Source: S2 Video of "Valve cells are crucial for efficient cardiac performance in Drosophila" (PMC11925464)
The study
The authors use valve-specific drivers to alter Rab4, Rab5, Rab11 or alpha-Spectrin in the two larval heart valve cells, and test how valve shape relates to heart function and movement of hemolymph (insect blood).

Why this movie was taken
It illustrates the dye angiography method. A white prepupa is glued to a slide and black ink is injected once (0.1 s, 2 psi) into its posterior end through a glass capillary. Left: a labelled 3D scheme (heart in green, dye, injection capillary, pre pupa). Top right: stereomicroscope view in colour; the capillary enters at the right, posterior end, so anterior is left. Bottom right, black in the first frame: a greyscale view, probably the same recording after subtraction of the first frame, so that brightness marks change (inferred from the methods). Genotype is not stated. The methods give about 100 frames/s for 30 s, but this file's real-time interval is not stated. No scale bar or clock is visible.

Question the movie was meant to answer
Where does the injected ink go in the living animal, and how does its distribution change over time?

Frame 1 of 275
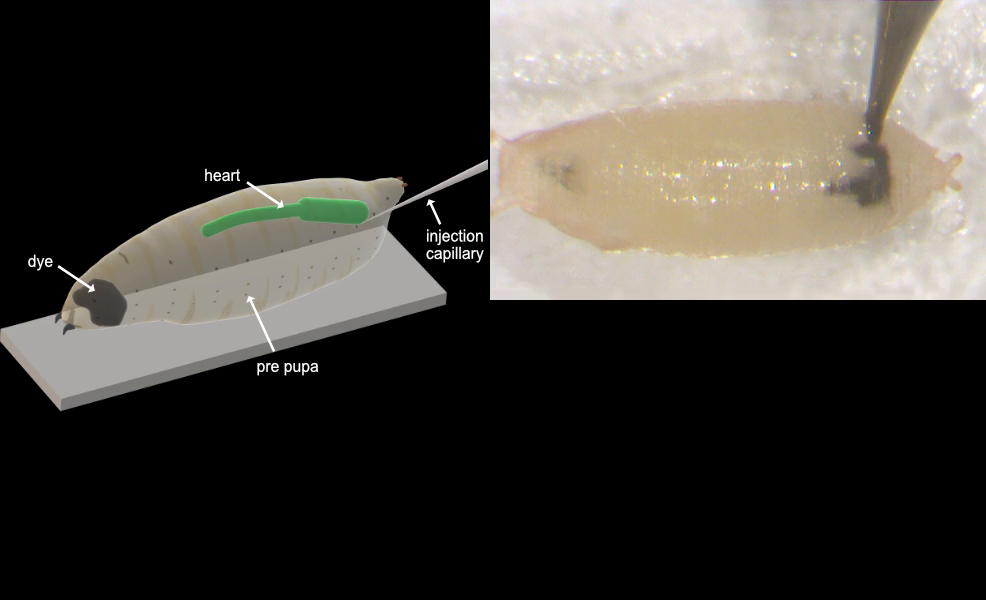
This prepupa moves its hemolymph through an open circulation driven by the dorsal vessel, a contractile tube beneath the dorsal midline. In *Drosophila* at this stage, hemolymph enters the wide posterior heart chamber through ostia, is pushed forward through the narrow aorta, leaves near the brain and drifts back through the body cavity. Two valve cells sit facing each other where heart meets aorta. From other work, their large vacuoles help them fill the lumen and close it as the heart relaxes, limiting backflow. The ink makes this transport visible: its arrival at the head should reflect how well heart and valve work together, although injection pressure, body-wall movement and mixing in the body cavity could also spread it.

The animal already holds ink in its posterior end, as a dense, irregular pool beside the capillary tip with a short forward extension near the midline. Whether that extension lies in the heart or in surrounding hemolymph cannot be told. A fainter dark patch lies near the head; it may be the pigmented larval mouthparts or ink that arrived early. No continuous dark track joins the two. The heart itself is not discernible through the cuticle, so its beating cannot be judged, and the black change view is simply the starting reference.

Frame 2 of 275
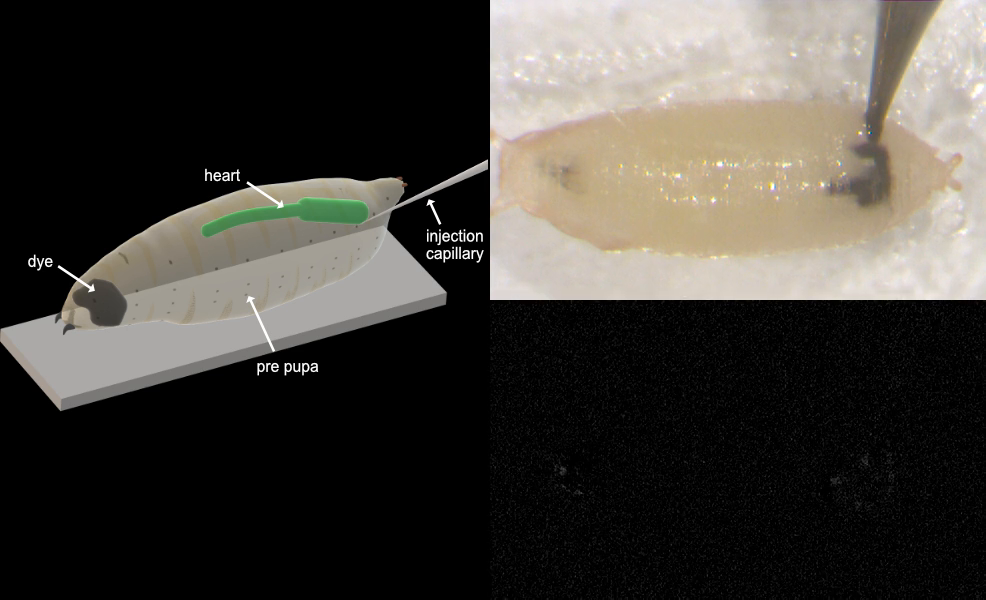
The ink has barely moved in this single frame step, and the pool, its forward extension and the head patch look essentially the same by eye. The change view picks up only weak signal, little above the noise. It comes from the margins of the posterior pool, including the tip of the forward extension, and from the head patch.

At the pool, this fits ink just starting to spread into the surrounding hemolymph, probably still driven by the injection pulse. At the head, it could mean ink already arriving through the aorta, but a slight twitch of dark mouthparts or of the whole animal would also light up such high-contrast edges. No signal above noise links the two sites along the midline, so forward transport by the heart is not yet shown.

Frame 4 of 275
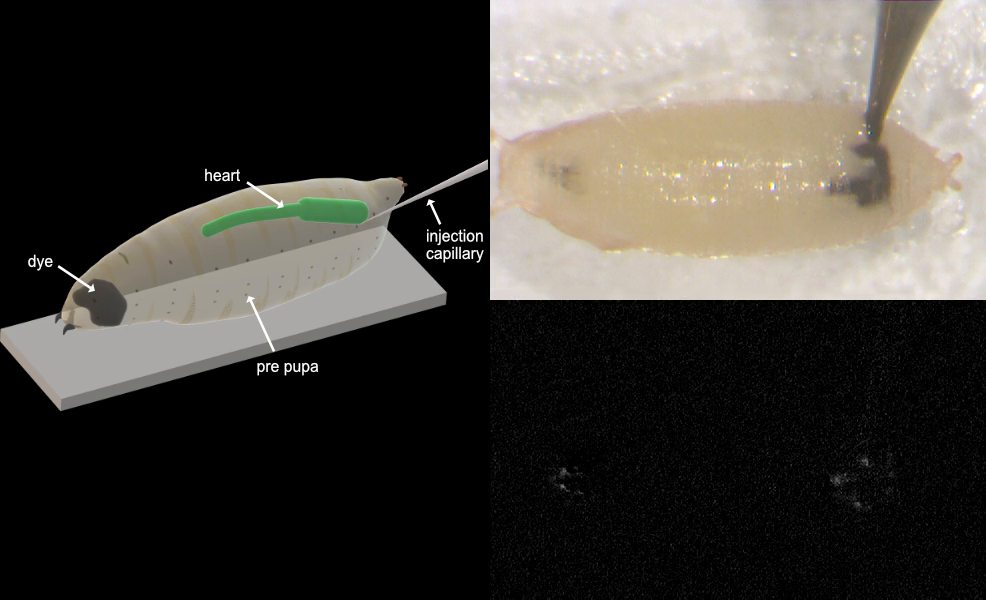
Ink around the injection site is starting to spread locally, while the change at the head is probably a small movement of the mouthparts. The pool signal strengthens step by step at the tip of the forward extension and on the two flanks, and stays weak along the rear edge, which fits ink pushing forward and sideways into hemolymph. Residual injection pressure, heart suction through the ostia or both could drive this.

The head patch brightens over the same frames as two short streaks, but neighbouring spots there grow lighter, so the region as a whole darkens hardly at all. Arriving ink should add darkness; a shift of dark mouthparts trades light for dark in this way. The body and capillary hold still to within a small fraction of a pixel, so drift of the whole animal is an unlikely cause. The midline between the two ends stays at noise level, although a thin stream could be hidden by cuticle and glare or cancel out if it was already steady in the reference frame.

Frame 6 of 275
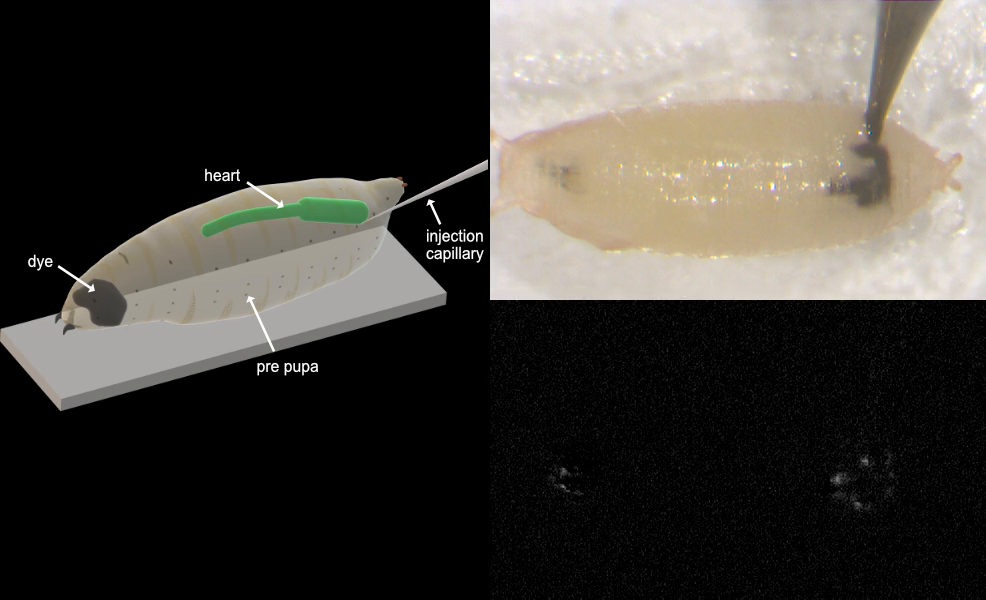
The ink pool is still spreading around the injection site, slowly enough that its outline in the colour view has not visibly changed. Change rises at the tip of the forward extension and on both flanks, most on the flank away from the capillary, while only a weak strip marks the rear margin. The spread is therefore biased forward and sideways. Local mixing with hemolymph and body-wall or heart movement could contribute, but the animal as a whole has not drifted.

Just ahead of the tip, a small patch lies below the background noise, meaning that this spot has become lighter. Ink or tissue has probably shifted away from it, so the change signal does not simply report added ink. A similar lighter area borders the head streaks, which have strengthened, again as expected if dark mouthparts moved. The midline is still silent, leaving aortic delivery unproven.

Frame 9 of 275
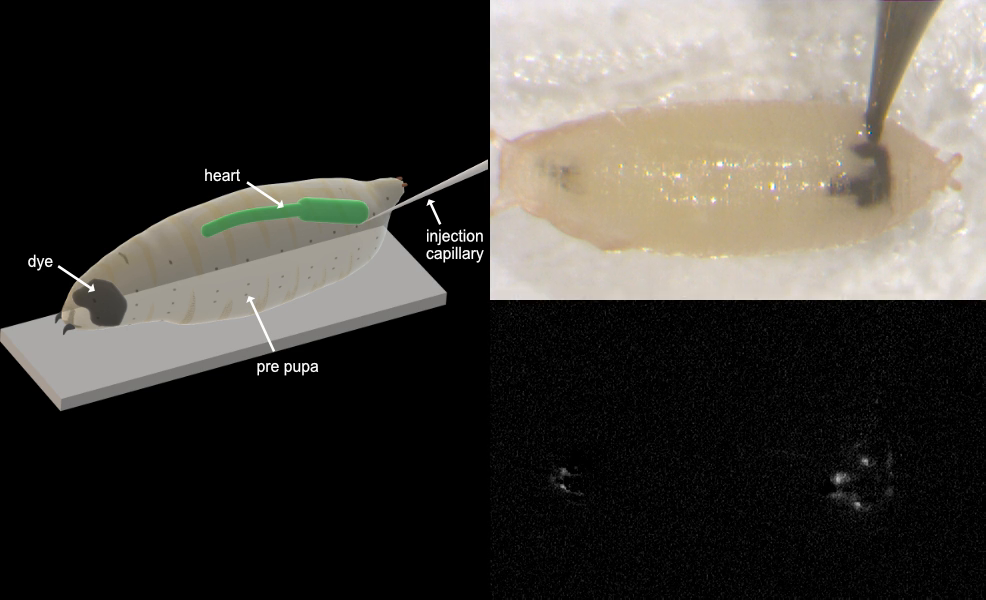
The ink at the front of the posterior pool keeps shifting, and this part of the animal is now clearly more active than the rest. Over these three steps the signal rises gradually at the tip of the forward extension and on the flank away from the capillary, while the rear margin changes little. It fits ink being drawn or pushed toward the heart's posterior chamber, but the below-background patch beside the tip persists, so some tissue or ink is probably also being displaced there.

The rise is smooth, with no rhythmic rise and fall that would mark heartbeats, so residual injection pressure or slow relaxation of the punctured body wall could equally drive it. A very faint streak may lie ahead of the pool, but it barely exceeds noise. The head streaks are only slightly stronger, so aortic delivery is still not shown.

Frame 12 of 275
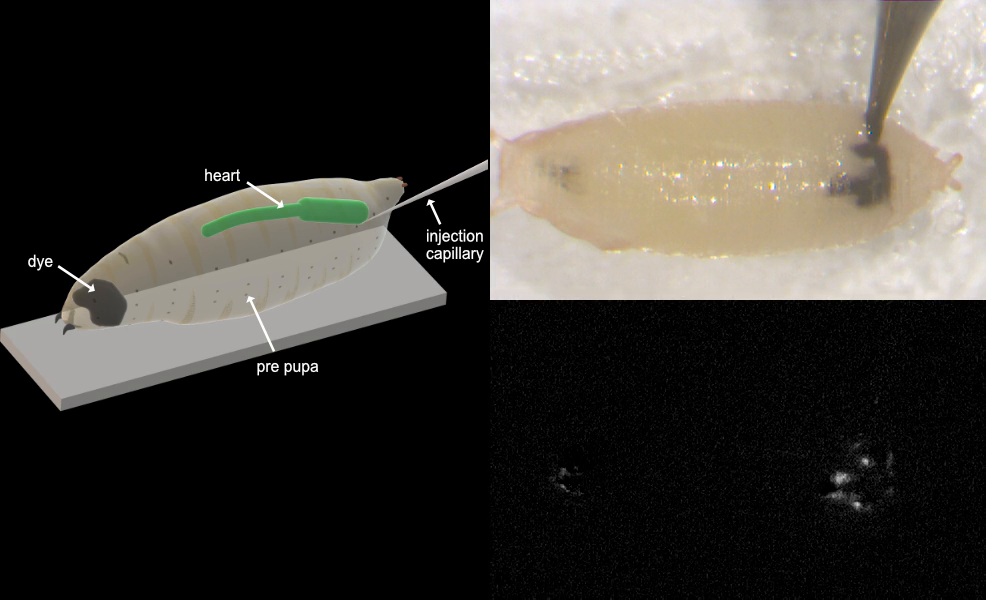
The two ends of the animal now behave differently: ink near the injection site keeps shifting, while the head drifts back toward its starting state. At the pool, change grows gradually at the tip of the forward extension and along the flank away from the capillary, where it now reaches forward as a thin wedge beside the persistent below-background patch. This fits ink still creeping forward through hemolymph around the rear of the heart, although local tissue displacement could contribute.

The head streaks dim and break up over the same frames. Ink steadily delivered by the aorta should build up there, so this further weakens the arrival reading left open at frame 2 and favors a small movement of dark mouthparts or head tissue that is now relaxing; washout of a little early ink remains possible. Opposite trends at the two ends also argue against uniform drift of the whole animal as the only cause. The midline still shows no convincing stream, and no heartbeat rhythm is visible.

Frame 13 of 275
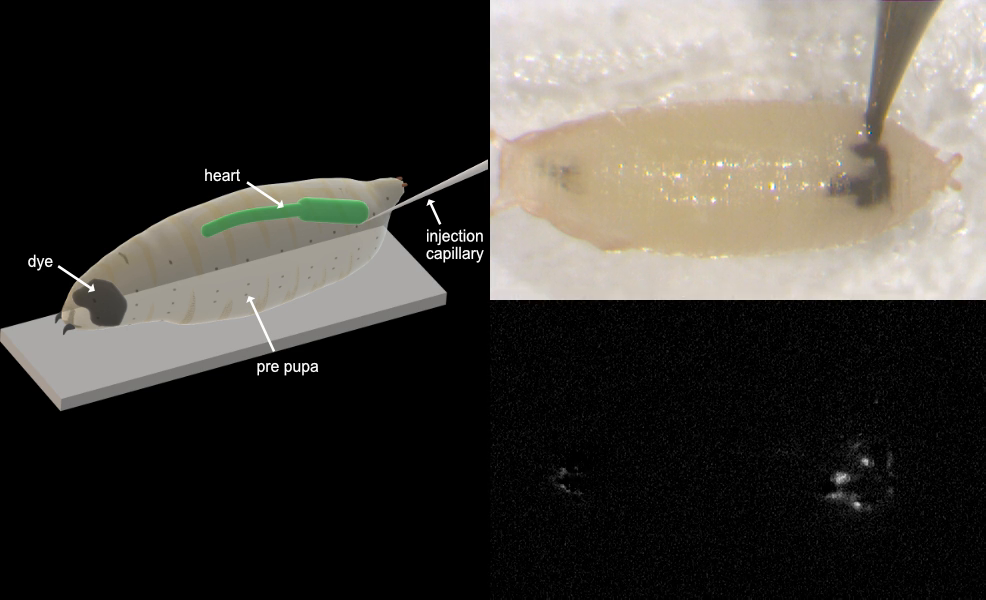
The ink at the front of the pool continues its slow creep, and one frame step adds only a little. The thin wedge on the flank away from the capillary strengthens by about as much as in each of the preceding steps, its front edging slightly forward, while the tip of the forward extension looks the same. The below-background patch beside the tip persists but is shrinking. A steady gain of this kind fits ink seeping through hemolymph; there is no jump that would mark a heartbeat.

The faint streak ahead of the pool, first suspected at frame 9, is slightly easier to see. It could be dilute ink entering the heart, but it lies well to the capillary side of the midline, where a tiny body-wall movement could alter cuticle reflections, so I would not call it heart flow yet. The head streaks fade a little further, in line with the relaxation inferred at frame 12, and nothing connects them to the pool.

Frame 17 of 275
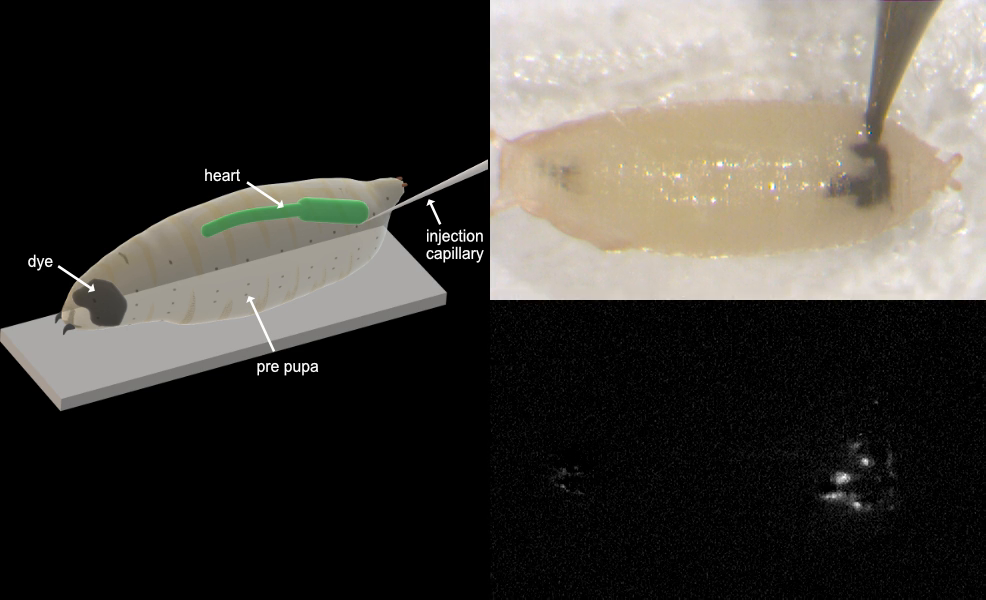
Ink is gathering at the front of the pool on the flank away from the capillary. The thin wedge there roughly doubles in strength over these four steps and pushes its front farther ahead, while the tip of the forward extension gains more slowly. The patch beside the tip that had become lighter now darkens again, so ink is probably filling that spot too. The rise is smooth and local, as expected of ink moving through hemolymph under fading injection pressure, relaxing tissue or gentle suction near the heart's inlets.

The faint streak ahead of the pool strengthens slightly but shows no front advancing toward the head, and it does not join the wedge. A stream of ink pumped along the heart should build into a connected track, so heart entry remains unsupported. The head signal is at most slightly weaker, again giving no sign of ink accumulating there, and no heartbeat rhythm appears.

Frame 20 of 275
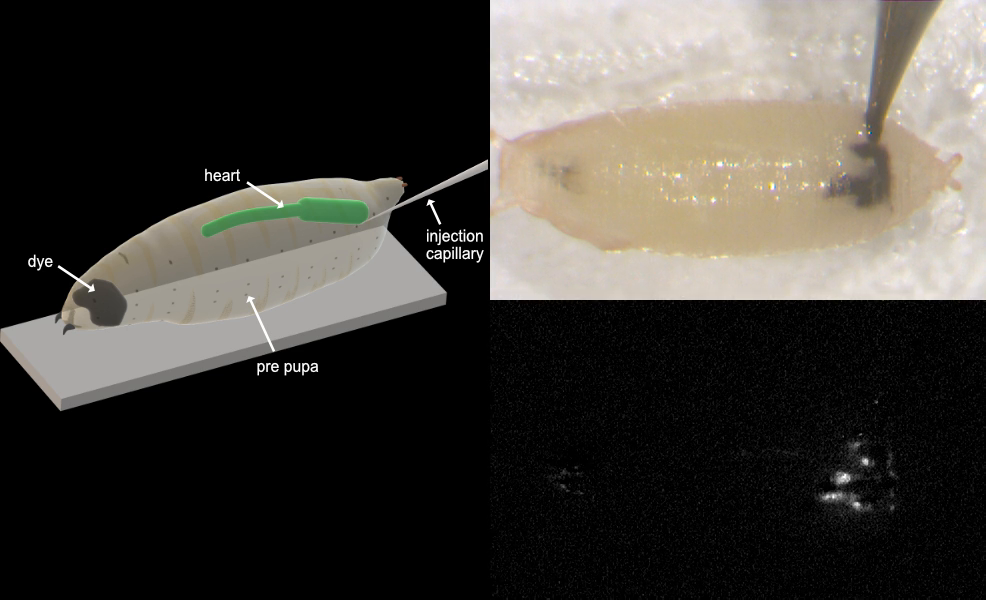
Ink keeps collecting at the front of the pool, and the pool is not yet at rest. The wedge on the flank away from the capillary strengthens by about a quarter over these three steps, while its front advances only marginally. Ink is thus thickening in one place more than travelling. The spot beside the tip that had been lighter continues to darken, and the rear margin hardly changes. This could be ink pooling against tissue or near the heart's inlets, but nothing here shows which.

The faint streak ahead of the pool recurs as a thin line in the same place in each frame, so it is probably a real change. It stays on the capillary side of the midline, with no front advancing toward the head. Dilute ink in or beside the heart could produce it, but so could a tiny shift of cuticle reflections or of a dorsal tracheal trunk, which runs lengthwise beside the heart. The head signal has faded to a faint trace, so ink delivery through the aorta is still unsupported.

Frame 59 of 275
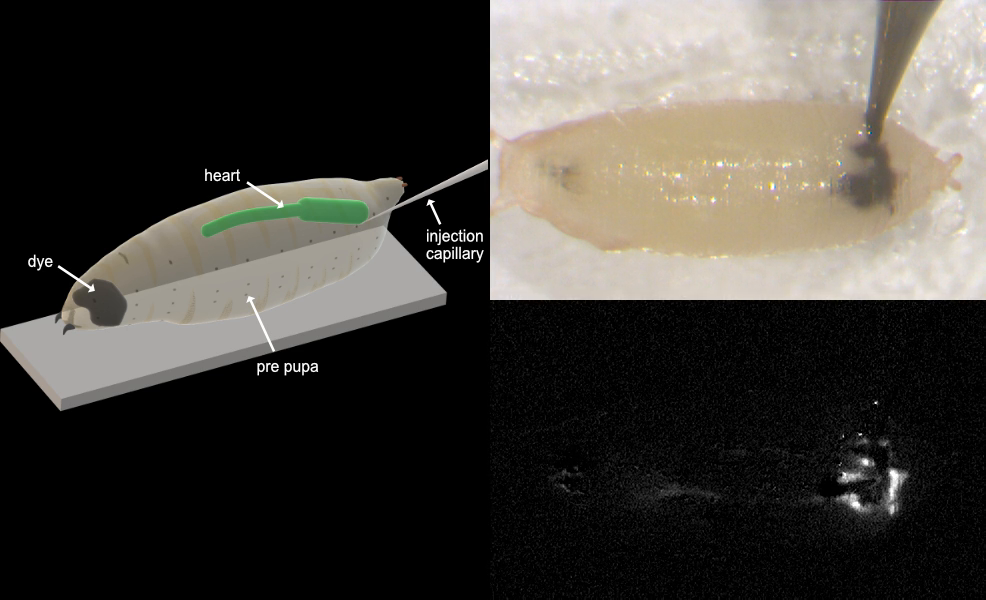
The heart is now probably taking up ink and carrying it forward in pulses. A first, faint pulse left the front of the pool near frame 27: the wedge that had been building there abruptly emptied as a weak streak ran ahead of it. The wedge partly refilled, then emptied again near frame 44 into a stronger plume about 17 frames after the first. The plume ran forward along the same confined track, lost its connection to the pool, slowed at mid-body and blurred into a haze just ahead of it. Filling and abrupt emptying on one track fit uptake and ejection by the heart better than spread through open hemolymph. Wall contractions and valve closure are not visible, and residual pressure could still help.

The pool's forward extension has cleared in steps with the pulses, so ink leaves that spot. Between pulses ink also spread rearward. The track runs somewhat off the midline, on the flank away from the capillary; the fainter capillary-side streak lies off it and is unlikely to mark heart flow. The head streaks faded and returned as paired light and dark spots, so mouthpart movement still explains them.

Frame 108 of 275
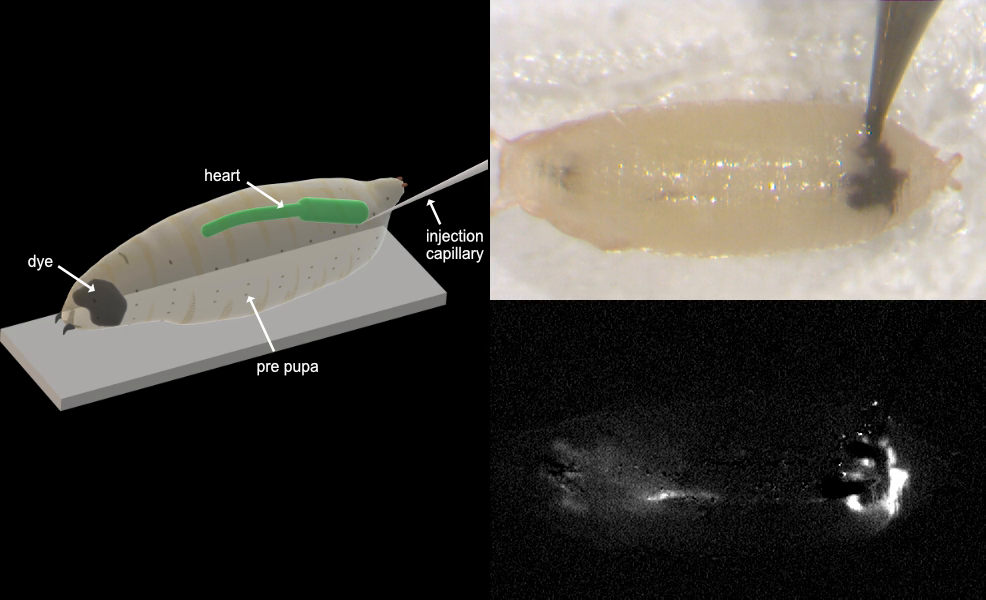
The heart is now very probably pumping ink forward in discrete boluses, and this ink is collecting toward the head. Four more boluses start near frames 60, 73, 85 and 97. Their spacing shortens from about 16 frames to 12, so the beat seems to speed up if frames are evenly timed, and each carries more visible ink than the one before. In the latest cycle, a streak grows forward from the pool over about four frames, as expected if the heart chamber is filling with ink. Its rear end then detaches and sweeps to mid-body within about two frames, which fits ejection into the aorta. The bolus stalls there, fading over several frames. None flows back, which is consistent with a closing valve, though the valve itself is not visible.

Repetition along one track makes residual injection pressure a poor explanation. The haze between mid-body and head has brightened and spread, reaching the mouthparts first on the flank away from the capillary, so ink is now building up at the head, probably after leaving the aorta. The pool keeps spreading rearward.

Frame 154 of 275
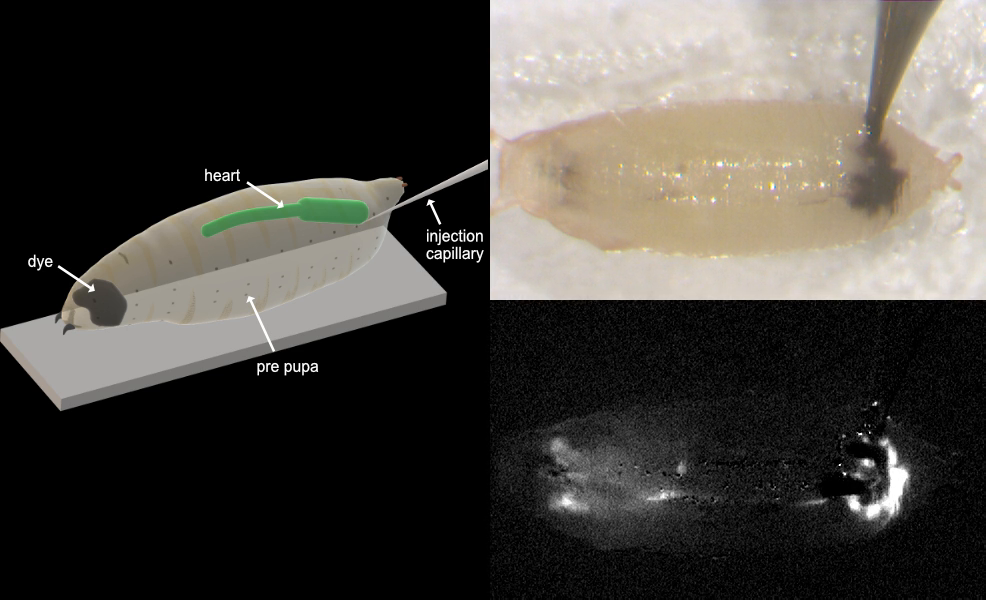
The heart keeps pumping ink forward beat after beat, and the ink is now filling the hemolymph of about the front two fifths of the body. The haze has brightened and reached both flanks, and two strong patches have formed on either side of the midline near the mouthparts, the one away from the capillary jumping in strength just after frame 141. The head also looks greyer in the colour view. The haze fades out behind this region, with no clear return along the body cavity yet.

The rhythm is steady, with a new streak about every eleven frames, and the cycle of filling, detachment, rapid sweep and stalling is unchanged. Each bolus, however, is paler: contrast falls to about half of what it was near frame 100. As the rhythm holds, the likely cause is less ink at the heart's inlets, where the cleared patch has enlarged, though a smaller stroke cannot be excluded. Ink never fully clears where boluses stall, near where the scheme ends the aorta, and a small dark spot appears beside this place on the capillary side. No backward movement is visible, which fits a competent valve without proving it.

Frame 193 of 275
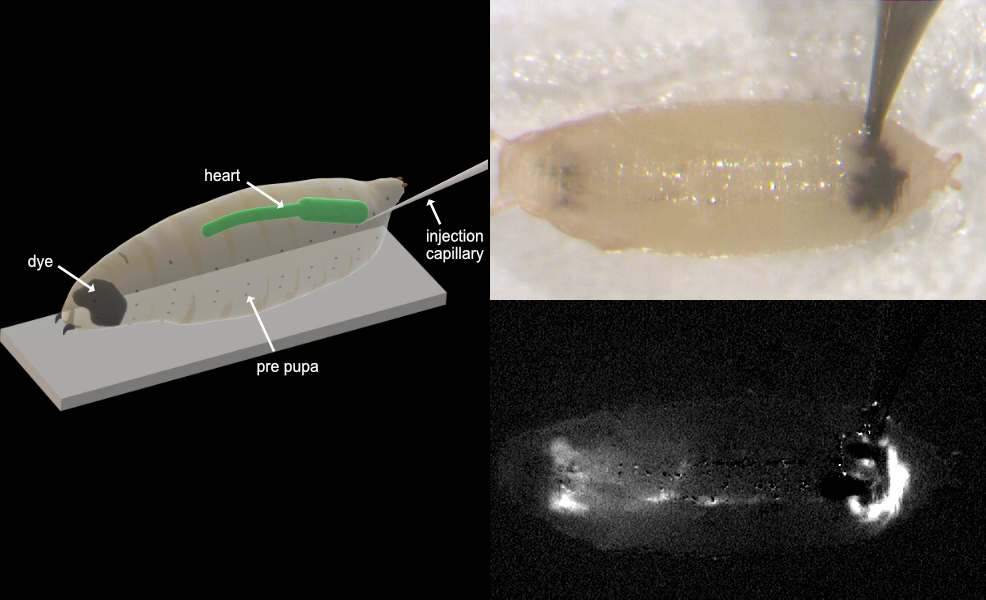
The heart keeps pumping ink forward at a steady rate, and the head region goes on filling, though each bolus is paler still. The two patches beside the mouthparts are brighter and broader, and the haze around them is slightly denser. Its rear limit, just ahead of mid-body, has moved little, so ink is building up faster than it visibly returns. Slow flow past the tissues could explain this, though thinly diluted ink might escape detection. The small spot near that limit strengthened until about frame 165 and then partly cleared, so ink can be held there and released.

The beats still follow one another about eleven frames apart. After the previous bolus fades, a new streak forms at the pool, lengthens, detaches and reaches mid-body about five frames after it appeared. The posterior track is then clearing, and no ink visibly runs back. This fits valve closure during refilling, but forward suction or flow by the vessel wall could contribute. Boluses now stand out only weakly where they stall, close to the haze's rear edge, where the aorta probably opens or runs deeper.

